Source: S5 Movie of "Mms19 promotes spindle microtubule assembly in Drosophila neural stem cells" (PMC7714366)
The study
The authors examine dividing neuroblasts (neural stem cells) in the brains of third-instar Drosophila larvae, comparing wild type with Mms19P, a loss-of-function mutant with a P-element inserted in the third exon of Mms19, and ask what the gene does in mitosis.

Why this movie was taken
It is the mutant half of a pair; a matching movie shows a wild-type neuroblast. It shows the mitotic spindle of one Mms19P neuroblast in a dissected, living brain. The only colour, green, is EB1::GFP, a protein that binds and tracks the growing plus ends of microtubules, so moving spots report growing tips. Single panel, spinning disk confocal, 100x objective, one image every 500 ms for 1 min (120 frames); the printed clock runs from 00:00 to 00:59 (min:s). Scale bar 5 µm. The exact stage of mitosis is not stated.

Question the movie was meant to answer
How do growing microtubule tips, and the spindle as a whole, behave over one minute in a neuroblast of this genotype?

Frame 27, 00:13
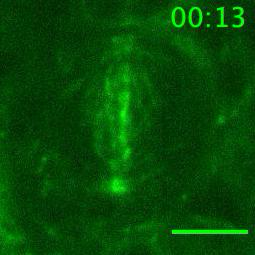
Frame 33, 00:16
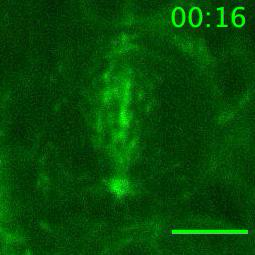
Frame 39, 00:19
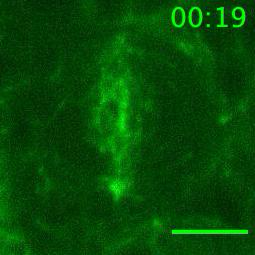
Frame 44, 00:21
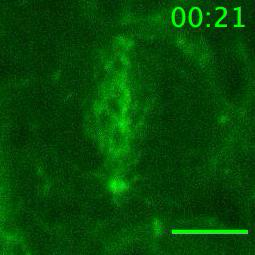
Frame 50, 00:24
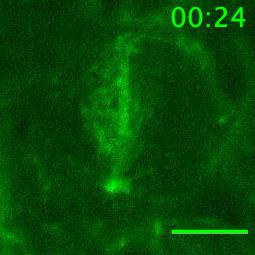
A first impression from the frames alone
The weaker centrosome may be partly detached: a faint EB1 focus stays beyond the end of the fibres, which open and later close short of it. Seen: at 00:13 to 00:16 the weaker focus already sits apart from the spindle body, across an EB1-poor gap. From about 00:33 this end dims. By 00:44 to 00:52 the body ends in open, splayed strands about 7 µm from the stronger pole, while faint EB1 persists about 9 µm out. By 00:59 the fibres arch to an apex about 8 µm out, again short of the faint signal beyond. Inference: the fibres may be focusing without the centrosome, and the EB1 focus may be a centrosome held by few fibres. This goes further than 'one pole is weaker', because the spindle end and the focus would be two separate structures. Known: acentrosomal focusing by minus-end motors occurs in fly cells. Tilt out of the section could also dim and truncate this end, but it does not easily explain a new apex forming inside a remaining focus.

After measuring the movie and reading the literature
Is a spindle end detached, or just tilting?
In one mutant fly neural stem cell, one end of the spindle seems to come away from its pole, but for the first half-minute microtubule tips grow out of that pole across the gap, similar gaps appear in two normal cells, and the authors say this spindle tilts; whether the pole lets go later cannot be tested in a single optical section.

Two tests the claim needs could not be made: no centrosome marker and no z-stack exist for this cell. Tilt and late detachment therefore cannot be separated directly, and everything below concerns one mutant cell.

A centrosome that lets go of its spindle should stop feeding microtubules into it. A spindle end that leaves the optical section should fade gradually from the tip inward.

Much of what the first reader saw is there. The weak focus lies about 9.3 µm from the strong pole, and at 00:13-00:16 EB1 between it and the body falls to about 0.3 of body level. By frames 93-105 the body stops 6.9-7.0 µm from the strong pole, with weak signal beyond it above background. The final arch is visible for only a second or two.

The early 'separation' is not detachment. In 2 of 2 windows during the first 30 s, comets run from the focus across the gap (9.7 against 6.1; 11.6 against 6.2), as at the strong pole, the positive control, in 4 of 4. The gap then fills. Gaps also occur in 2 of 2 wild-type cells: in S1 at one pole in 5 of 5 frames, and in S4 the body recedes about 2 µm at 4 of 13 time points and returns.

The later change is uncertain. Outgoing comets are not measurable in 0 of 2 late windows, although two cruder tests left a weak excess. Tilt is favoured because the loss is graded: 0.43-0.64 at the far end, 0.74-0.87 nearer the middle, and about 1 through y 115-165. The residual signal also shifts position.

Several measurements go against tilt. The weak pole's gap is emptier than the strong pole's in 20 of 20 time points, the late focus is narrower rather than blurred, the surroundings show no abrupt change, and the recession slightly exceeds wild type. These fit a weakening centrosome or partial detachment equally well, so I put tilt at 70%, weakening at 18% and detachment at 10%.

The authors' legend says this spindle 'appears to tilt repeatedly', and Fig 4B shows the weak focus in place at 0 and 10 s. Fig 3B concerns detachment from the cortex. Centrosome detachment with unfocused poles is already known in asp mutant neuroblasts, so a confirmed case would add only a new gene.

Seen: a fluctuating gap, early comet traffic across it, graded late loss, wild-type gaps. Untested: tilt, weakening and detachment as causes.

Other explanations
A. Real late partial detachment, after about 30 s, with fibres focusing without the centrosome: about 10%. For: no outgoing comets in the late gap (0 of 2 windows), edge 2.1-2.7 µm from the earlier pole position at frames 94-112, comets running toward the middle from the apex region (12.0/7.8, one window), the arch, and points (b), (c), (e) above. Against: the focus is connected in the first 30 s, loss is graded, the late signal is not one steady spot, and no marker exists.
B. In-plane weakening of one centrosome (fewer microtubules, not detached): about 18%. For: the authors report delayed microtubule assembly from one centrosome in two mutant examples (S5B,C Fig), and points (b), (c), (d) fit it as well as A. Against: this spindle is already assembled, the body fibres at that end fade too, and pole identity is unknown.
C. Photobleaching: about 1%. The strong pole stays 131-168 throughout and the loss is local.
D. Noise or file artefact: about 1%. No duplicate frames; one difference bump at frames 106-109 is too brief to explain the trend.

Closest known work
PMC7714366 (opened, the source): same cell; the authors call the motion tilt, not detachment.
Nearest for the claim, PMC10047693 (opened, review of Asp/ASPM): asp mutant fly neuroblasts often have unfocused poles, reduced asters and centrosomes detached from the poles; it cites Schoborg et al. 2015 (not opened) for live neuroblasts. Same: cell type and proposed geometry. Differs: the gene; detached centrosomes are established there and can move randomly, while here the focus stays near the axis and early on emits comets into the spindle. What would be left as new: only that Mms19 loss does this, transiently, which is not shown.
PMC5825849 (opened by passages): Mms19 knockdown embryos have kinked axes and centrosomes misplaced from the division axis; fixed embryos, not pole detachment in neuroblasts.
PMC4802056 and PMC4447278 (search openings only): HSET links centrosomes to poles; acentriolar organizing centres in fly cells. Related mechanism only.

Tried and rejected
Valley prominence: the weak pole's valley is shallower than the strong pole's in 11 of 13 time points, equal in 1, deeper in 1. But gap/body is lower at the weak pole in 20 of 20. The two measures disagree because the weak focus is itself dim, so I draw no conclusion from either alone.
Late WT S4 edge positions are unreliable (drift, bleaching).
High-pass texture as a focus measure: it rises as signal falls, so noise contributes; it is nonetheless listed as going against defocus.
Top-peak search in 6-frame means jumps to body signal (y 61-67) at frames 43-60; those distances were discarded.
Space-time correlation: shows motion away from the top at y 55-110 in all four quarters, including a late excess in the gap (0.31 up, 0.43 down), but off-cell controls were high in the first quarter. A first trajectory test also left a weak late outgoing excess (4.7 against 3.7). These disagree with the later test, so 'no late flux' is not firm.
WT S1: frame 8 picked a wrong top pole, so only its lower pole is used; the scale bar reading is uncertain, so no micrometre values are used.

